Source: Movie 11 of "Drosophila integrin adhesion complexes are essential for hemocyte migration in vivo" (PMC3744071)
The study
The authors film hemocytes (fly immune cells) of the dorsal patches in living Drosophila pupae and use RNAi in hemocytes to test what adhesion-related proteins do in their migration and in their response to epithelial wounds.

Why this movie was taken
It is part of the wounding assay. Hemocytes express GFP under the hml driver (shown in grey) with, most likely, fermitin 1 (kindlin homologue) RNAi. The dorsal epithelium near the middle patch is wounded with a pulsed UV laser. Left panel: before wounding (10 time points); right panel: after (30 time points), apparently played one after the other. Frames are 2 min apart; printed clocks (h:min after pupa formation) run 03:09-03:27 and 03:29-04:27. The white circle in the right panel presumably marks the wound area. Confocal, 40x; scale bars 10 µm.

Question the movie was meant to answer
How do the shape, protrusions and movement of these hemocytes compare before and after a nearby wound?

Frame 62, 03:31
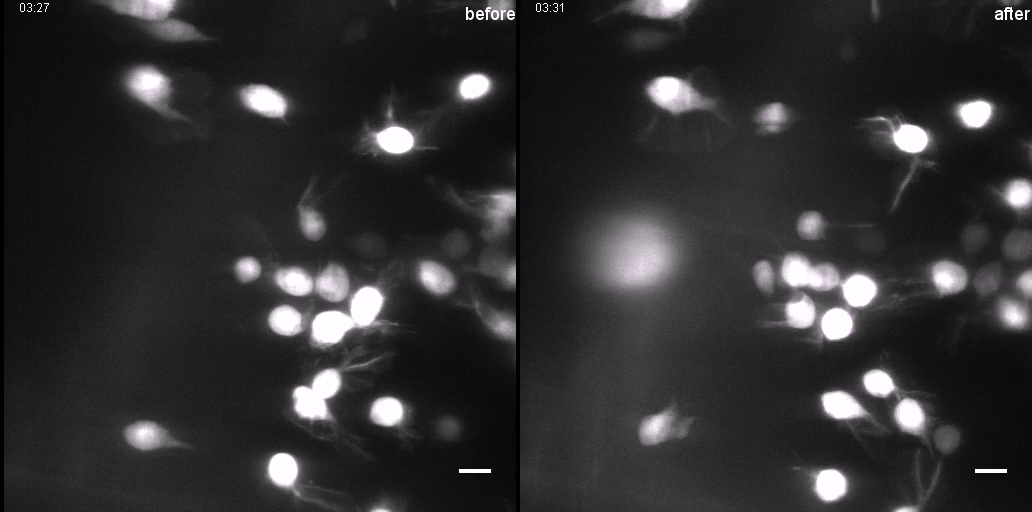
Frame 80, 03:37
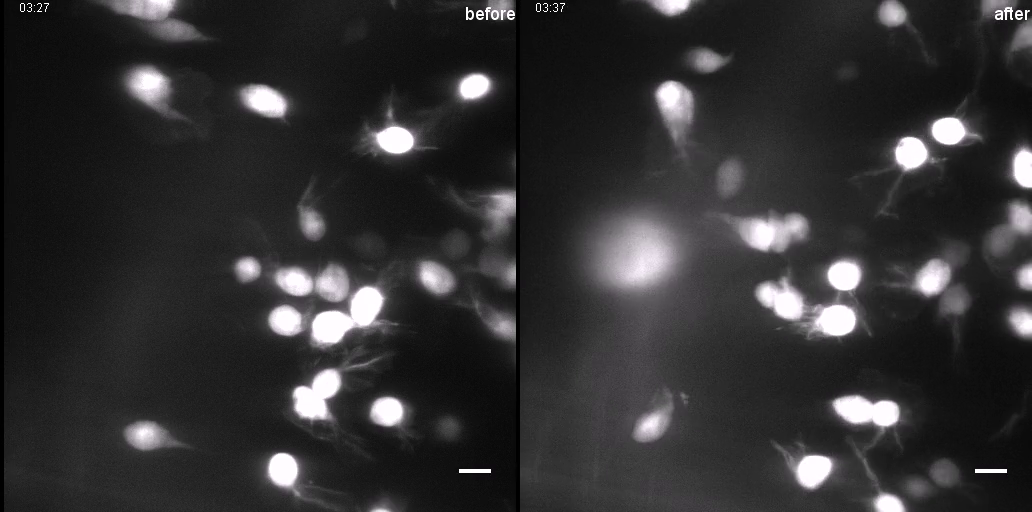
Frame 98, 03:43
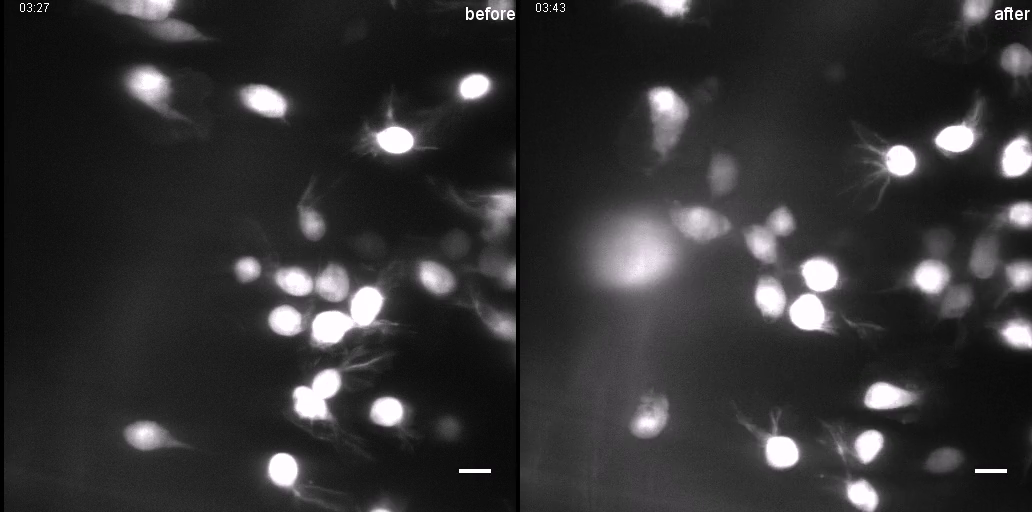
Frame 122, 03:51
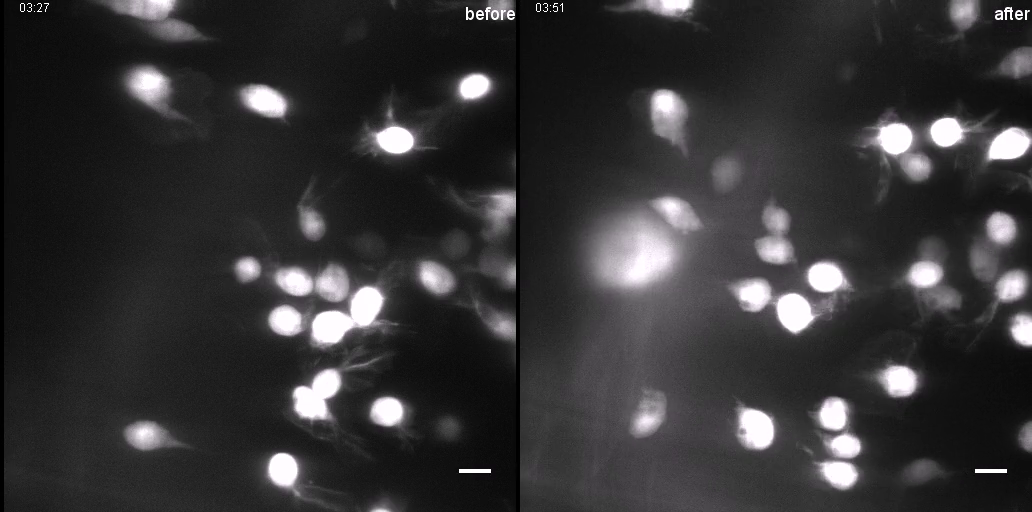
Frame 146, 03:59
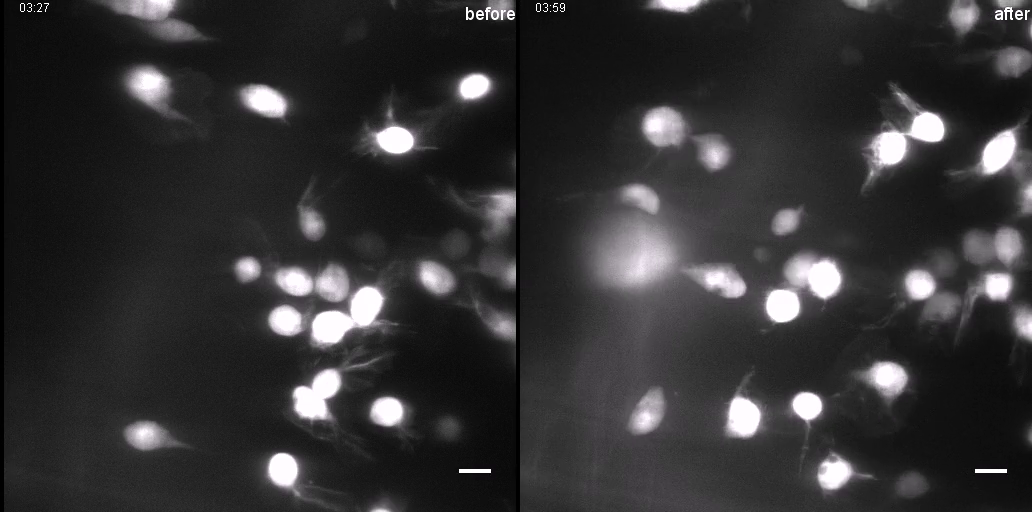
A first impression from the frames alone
Wound-responsive hemocytes are mostly the dimmer ones; the brightest cells rarely gain ground. Frames: the first two arrivals and the early leader that stalled are of low or middling hml-GFP brightness, while the near-saturated cells of the middle group build brushes but never reach the wound. The third arrival, bright at 03:29, is a partial exception. Knowledge: a Gal4 driver that runs both GFP and RNAi can make brightness a rough proxy for knockdown dose. Inference: cell-to-cell differences in driver strength could create an internal dose series in this animal, with stronger knockdown giving protrusion without traction. Alternatively, brightness may mark maturation state. Depth and starting distance are serious confounds, because cells near the wound are also closer to it and may lie at another focal level.

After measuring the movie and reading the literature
Cell brightness does not predict who reaches wounds
In this one movie of fly immune cells, all three cells followed to the wound started bright and looked dimmer by the time they arrived, and brightness did not detectably predict progress towards the wound, although a weak link cannot be ruled out.

The first reader suggested that dim hemocytes answer the wound while the brightest stay put, and that brightness might report RNAi dose. The decisive tests, depth-resolved unsaturated GFP and staining for the target, cannot be run here. What can be measured does not support the claim.

Three hemocytes reach the wound, and 3 of 3 started bright. Two come from the middle group, with cores 94-99% saturated at 03:29; the third, from above, starts at 225. Their integrated signal was below that of the two bright neighbours that stayed behind, so the arrivals were probably not the very brightest. But 0 of 4 dim or middling front cells arrived. A fourth bright front cell also failed.

The arrivals looked dim because 3 of 3 ended dimmer. Fading is not peculiar to arrival: one cell lost two thirds of its brightness in eight minutes while stopping about 39 um from the wound, then regained it as it backed away. Before wounding, the whole field halved and recovered. Such reversible changes suggest depth or cell shape; that cause is inferred, not tested. Apparent GFP here is therefore a poor stand-in for driver dose.

Bright cells do gain ground. Median net gain was 20.5 um for 17 saturated tracks and 8.5 um for 16 unsaturated ones; over 33 tracks brightness and woundward rate were unrelated, rho 0.04, or -0.01 allowing for starting distance. None of the other four wounding movies showed a significant relation either.

Several results cut the other way. In the first 20 minutes dimmer cells led, without significance, here and by median split in the control and mys movies; its presence in the control argues against RNAi dose, not against cell state. The test had only 46% power for 0.3 um/min. Elsewhere only 3 of 9 arrival tracks began bright, because several zyxin cells were dim and already near the wound. Fading on approach occurred in 6 of 9 of those tracks and is not a general rule across tracks.

The paper drives GFP and RNAi with one driver, so the dose idea was reasonable, but none of its three figures or its legends-only supplement analyses brightness. Fig. 3B's roughly three fermitin 1 RNAi arrivals match this movie. Wound-responsive hemocyte subsets are known by other markers. Conclusion: mostly an artefact of when brightness was judged, helped by clipping and starting distance; low interest.

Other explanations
1) Knockdown-dose series (brighter means more RNAi, less traction). For: hmlDelta-GAL4 drives both UAS-GFP and RNAi; F and G build brushes and do not arrive. Against: no correlation in 33 tracks; the non-significant early trend is also in control without RNAi; 3 of 3 arrivals started bright; brightness is reversible within minutes. Residual protein per cell untested. About 3%.
2) Cell state: Hml-low hemocytes respond better. For: motile wound-responsive PSC-like pupal cells are known; early trend in 3 of 5 movies; dim zyxin arrivals. Against: 0 of 4 dim front cells arrived here; no whole-track correlation in 5 animals. About 7%.
3) Starting distance. For: arrivals started at 53-55 um, F and G at 70-75 um; zyxin dim arrivals started at 20-33 um. Against: C (41 um), E (60 um) and track 6 (57 um) did not arrive. Likely partial cause, about 60%, not exclusive of the best explanation.
4) Bleaching alone. Against: F and G stay saturated, track 28 recovers. About 2%.

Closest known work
Nearest opened: PMC10560556 (passages): motile, wound-responsive PSC-like pupal hemocytes marked by tau-Gal4, leaving the dorsal patches at 4 h APF, smaller than Hml plasmatocytes. Same stage, place and laser wound; differs in marker, and no GFP level or RNAi dose is related to response in the passages read.
PMC8062135 (opened, passages): enhancer-marked plasmatocyte subpopulations respond better to wounds; VT17559 cells migrate faster. Differs: embryo, marker identity rather than hml-GFP level.
PMC3744071 (source, opened): same movies, no brightness analysis.
PMC7005108 and PMC3863427 (title and abstract only): Hml/Pxn differences in larval plasmatocytes; ecdysone activates hemocyte motility.
What is left as new: nothing established; only an untested weak early trend.

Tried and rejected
(a) Automatic track 12 seemed to show a dim cell (B=124) arriving; overlay and manual seeds show a swap from dim non-arriver C to bright B. Tracks 11, 14 and 39 also swap or split.
(b) 'Arrivals begin bright' as a general rule: rejected, only 3 of 9 arrival tracks in other movies.
(c) 'Bright front cells respond better': p=0.029 on 7 cells, 0.07 with H added; post hoc, not claimed.
(d) General dimming with approach: absent in 4 of 5 movies.
(e) Edge sharpness as depth proxy: A 0.119 to 0.101-0.122, undecided.
(f) Near-only subset (<60 um, n=9): rho +0.27, p=0.49, too small.
(g) Wound mask by frame difference failed; centres read off images, good to a few pixels.
(h) Literature searches for GAL4 reporter level against knockdown and for Hml level against motility gave no direct precedent.

